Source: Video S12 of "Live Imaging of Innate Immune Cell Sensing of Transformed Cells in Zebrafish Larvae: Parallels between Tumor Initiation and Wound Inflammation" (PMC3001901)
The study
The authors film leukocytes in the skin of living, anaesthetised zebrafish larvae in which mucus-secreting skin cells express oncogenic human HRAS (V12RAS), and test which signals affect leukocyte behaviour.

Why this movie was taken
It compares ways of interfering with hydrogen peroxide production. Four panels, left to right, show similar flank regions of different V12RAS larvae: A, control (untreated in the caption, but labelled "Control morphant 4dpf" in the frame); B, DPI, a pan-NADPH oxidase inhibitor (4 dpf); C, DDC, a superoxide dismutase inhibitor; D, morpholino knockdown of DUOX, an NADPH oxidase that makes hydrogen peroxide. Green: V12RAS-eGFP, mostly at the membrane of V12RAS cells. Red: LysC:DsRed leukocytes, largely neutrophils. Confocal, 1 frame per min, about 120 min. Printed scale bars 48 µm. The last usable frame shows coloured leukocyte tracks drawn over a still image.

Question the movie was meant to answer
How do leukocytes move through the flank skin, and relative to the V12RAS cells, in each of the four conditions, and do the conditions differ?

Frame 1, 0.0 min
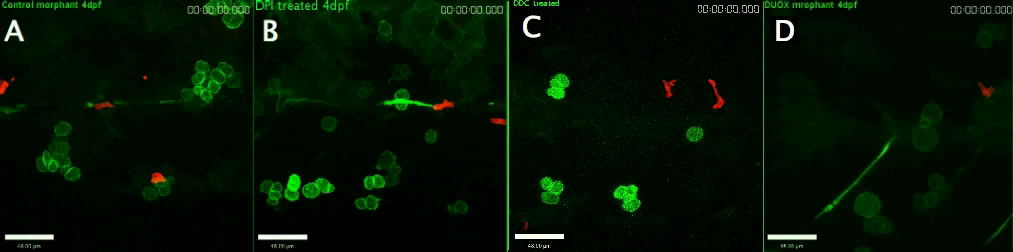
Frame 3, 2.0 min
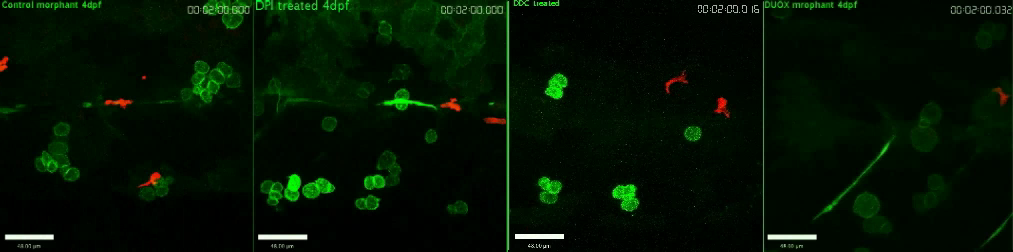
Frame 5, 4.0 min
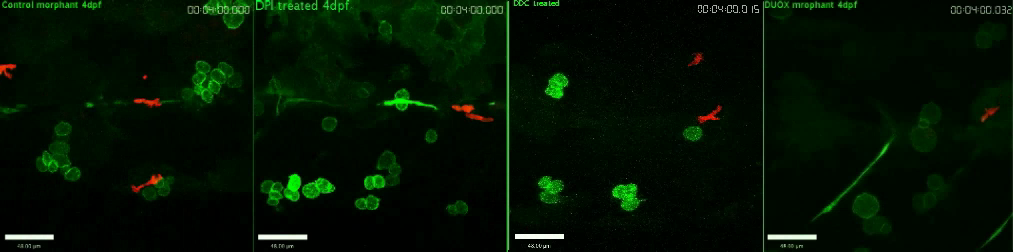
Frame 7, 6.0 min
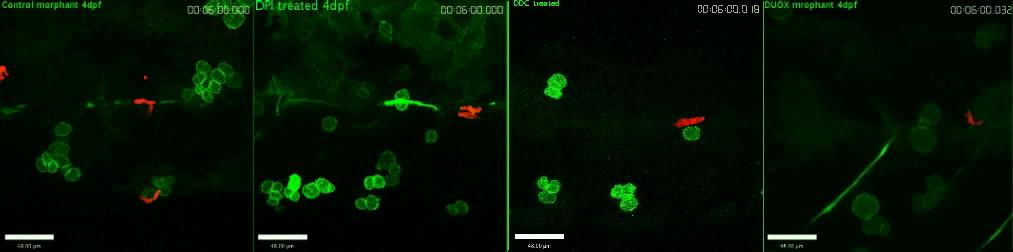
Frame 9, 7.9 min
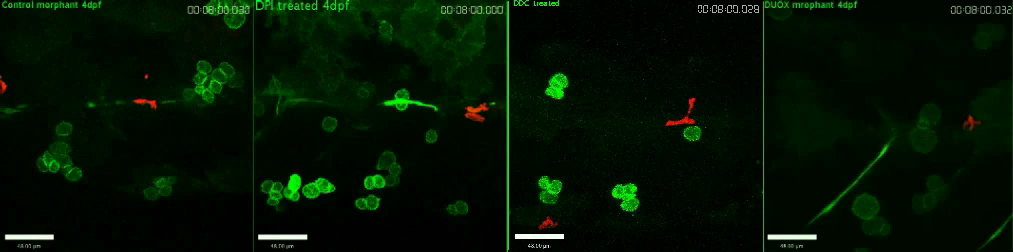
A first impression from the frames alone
A common straight route exists even where no GFP-positive strand is visible. Seen: control and DPI leukocytes use a corridor marked by a GFP-positive strand. The DDC leukocyte that runs about 190 µm in eight minutes follows an almost straight line at a similar level with no visible strand, and the DUOX-morphant overlay also has near-horizontal paths at mid-flank. The dim DUOX leukocyte enters and withdraws along such a line (about 44-58 min). Inference: the guide is a normal anatomical structure, and the strand is at most a marker of it. Established knowledge: the horizontal myoseptum and posterior lateral line nerve run along the flank near this level.

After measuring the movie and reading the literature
Immune cells share a known mid-flank pathway
Immune cells in zebrafish skin often run along a straight line at mid-flank, even where no bright green strand is visible, and the source paper already names this route as the horizontal myoseptum.

What cannot be tested comes first. No movie opened carries a nerve, vessel, matrix or depth label, so what guides the cells along mid-flank is unknown, and one of the two DUOX tracks cited by the first reader could not be found again in the pixels.

The flank of a zebrafish larva is split by the horizontal myoseptum, with the lateral line nerve near the same level (established knowledge). The first reader proposed that leukocytes in all four larvae follow a common route there, and that the green strand only marks it.

A near-horizontal run is seen in 4 of 4 larvae of this movie. Control and DPI cells repeatedly use a narrow corridor beside a strand. In DDC it rests on one cell that crosses the field: 215 µm, straightness 0.999, 23.9 µm/min. In DUOX it rests on one dim cell that goes in and out along one line in frames 44-59.

'No strand visible' needs narrowing. Time-averaged images show a faint green band a few pixels from the DDC run and another around the DUOX run, where chevron strands also bend. The better test is S3A, a larva without the oncogene: one run of 172 µm has straightness 0.999 and no green ridge lies under it. S5B and S13A also show the line, with 27% and 23% of red occupancy in 10 rows.

Evidence against a universal route: 10 of the 17 panels opened lack it. S5C, S13B and S13C have no dominant line (7-9% in the best 10 rows), and S4 and S14 show none. Many lack landmarks or hold wounds or clones, so they are weak negatives, but 'often used' is as far as I can claim. A faster-on-the-line reading also failed: 2 larvae for, 2 in the other direction.

The source paper has already reported the route. It says leukocytes in unwounded controls migrate along the horizontal myoseptum with a meandering index of 0.93, calls this the normal patrolling path, and says it is unperturbed by DPI or DUOX knockdown. Figures 2D,G, 3B, 6H-K and 7D show it. The nearest other paper opened, PMC9285731, shows macrophages crawling on lateral-line cells mainly after injury.

Conclusion: a normal mid-flank route that does not need a bright strand is likely (0.88). The anatomical name is the authors' and fits the chevrons (inference); the guide is open. What remains new is only the explicit remark about the strand, which the paper's own control implies.

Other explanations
1. The strand or V12RAS cells set the route. For: cells lie on or beside the strand in control, DPI and S5B; faint bands in DDC and DUOX; a clone on the line in S13A. Against: S3A has no V12RAS and no green ridge under the path. Probability 0.07.
2. Chance straight tracks. For: one clear runner each in DDC and DUOX; most panels opened lack the line. Against: repeated traffic in control, DPI, S5B and S13A. Probability 0.05.
3. Within the anatomical reading, the lateral line nerve or its interneuromast cells are the rail: established anatomy at this level; macrophages crawl on interneuromast cells after injury (PMC9285731). No label here; cannot be tested. 
4. A chemokine, matrix cleft or lymphatic cue: the authors write 'as though following a chemotactic guidance cue'. Untested; I cannot rank 3 and 4.

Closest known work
PMC3001901 (source; opened at keyword passages, Figures 1, 2, 3, 6, 7, S1, S2): same route, named, quantified in controls without V12RAS and called unperturbed with DPI and DUOX knockdown. Left as new: only the explicit remark that a bright GFP strand is not needed, which its own control already implies.
PMC9285731 (opened at keyword passages): macrophages crawl on interneuromast cells along the injured lateral line; different cell type and mainly after injury.
PMC9042226 (abstract only, not opened): lymphatic cells leave the horizontal myoseptum; different cell type.
PMC8120001, PMC3398414 (listed only, not opened): later HRAS-leukocyte papers, not checked for the route.

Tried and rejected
Fast-lane claim: split 2 against 2. An automatic scale-bar reading of S3A gave 367 px and so a wrong run length of 36 µm; the corrected bar is 77 px. A second S3A group (frames 13-17, straightness 0.25) mixed different cells or directions, so it is not a valid track, and not support. Per-column green ridge against red was unreliable where goblet cells dominate. Panel C detections in early frames include fixed goblet cells. DPI rows 175-184 are goblet-cell bleed-through. S5A was not measured: its leukocytes are green. Nine literature searches named no guide for neutrophils on the myoseptum. S1, S2 and S6-S11 not opened.

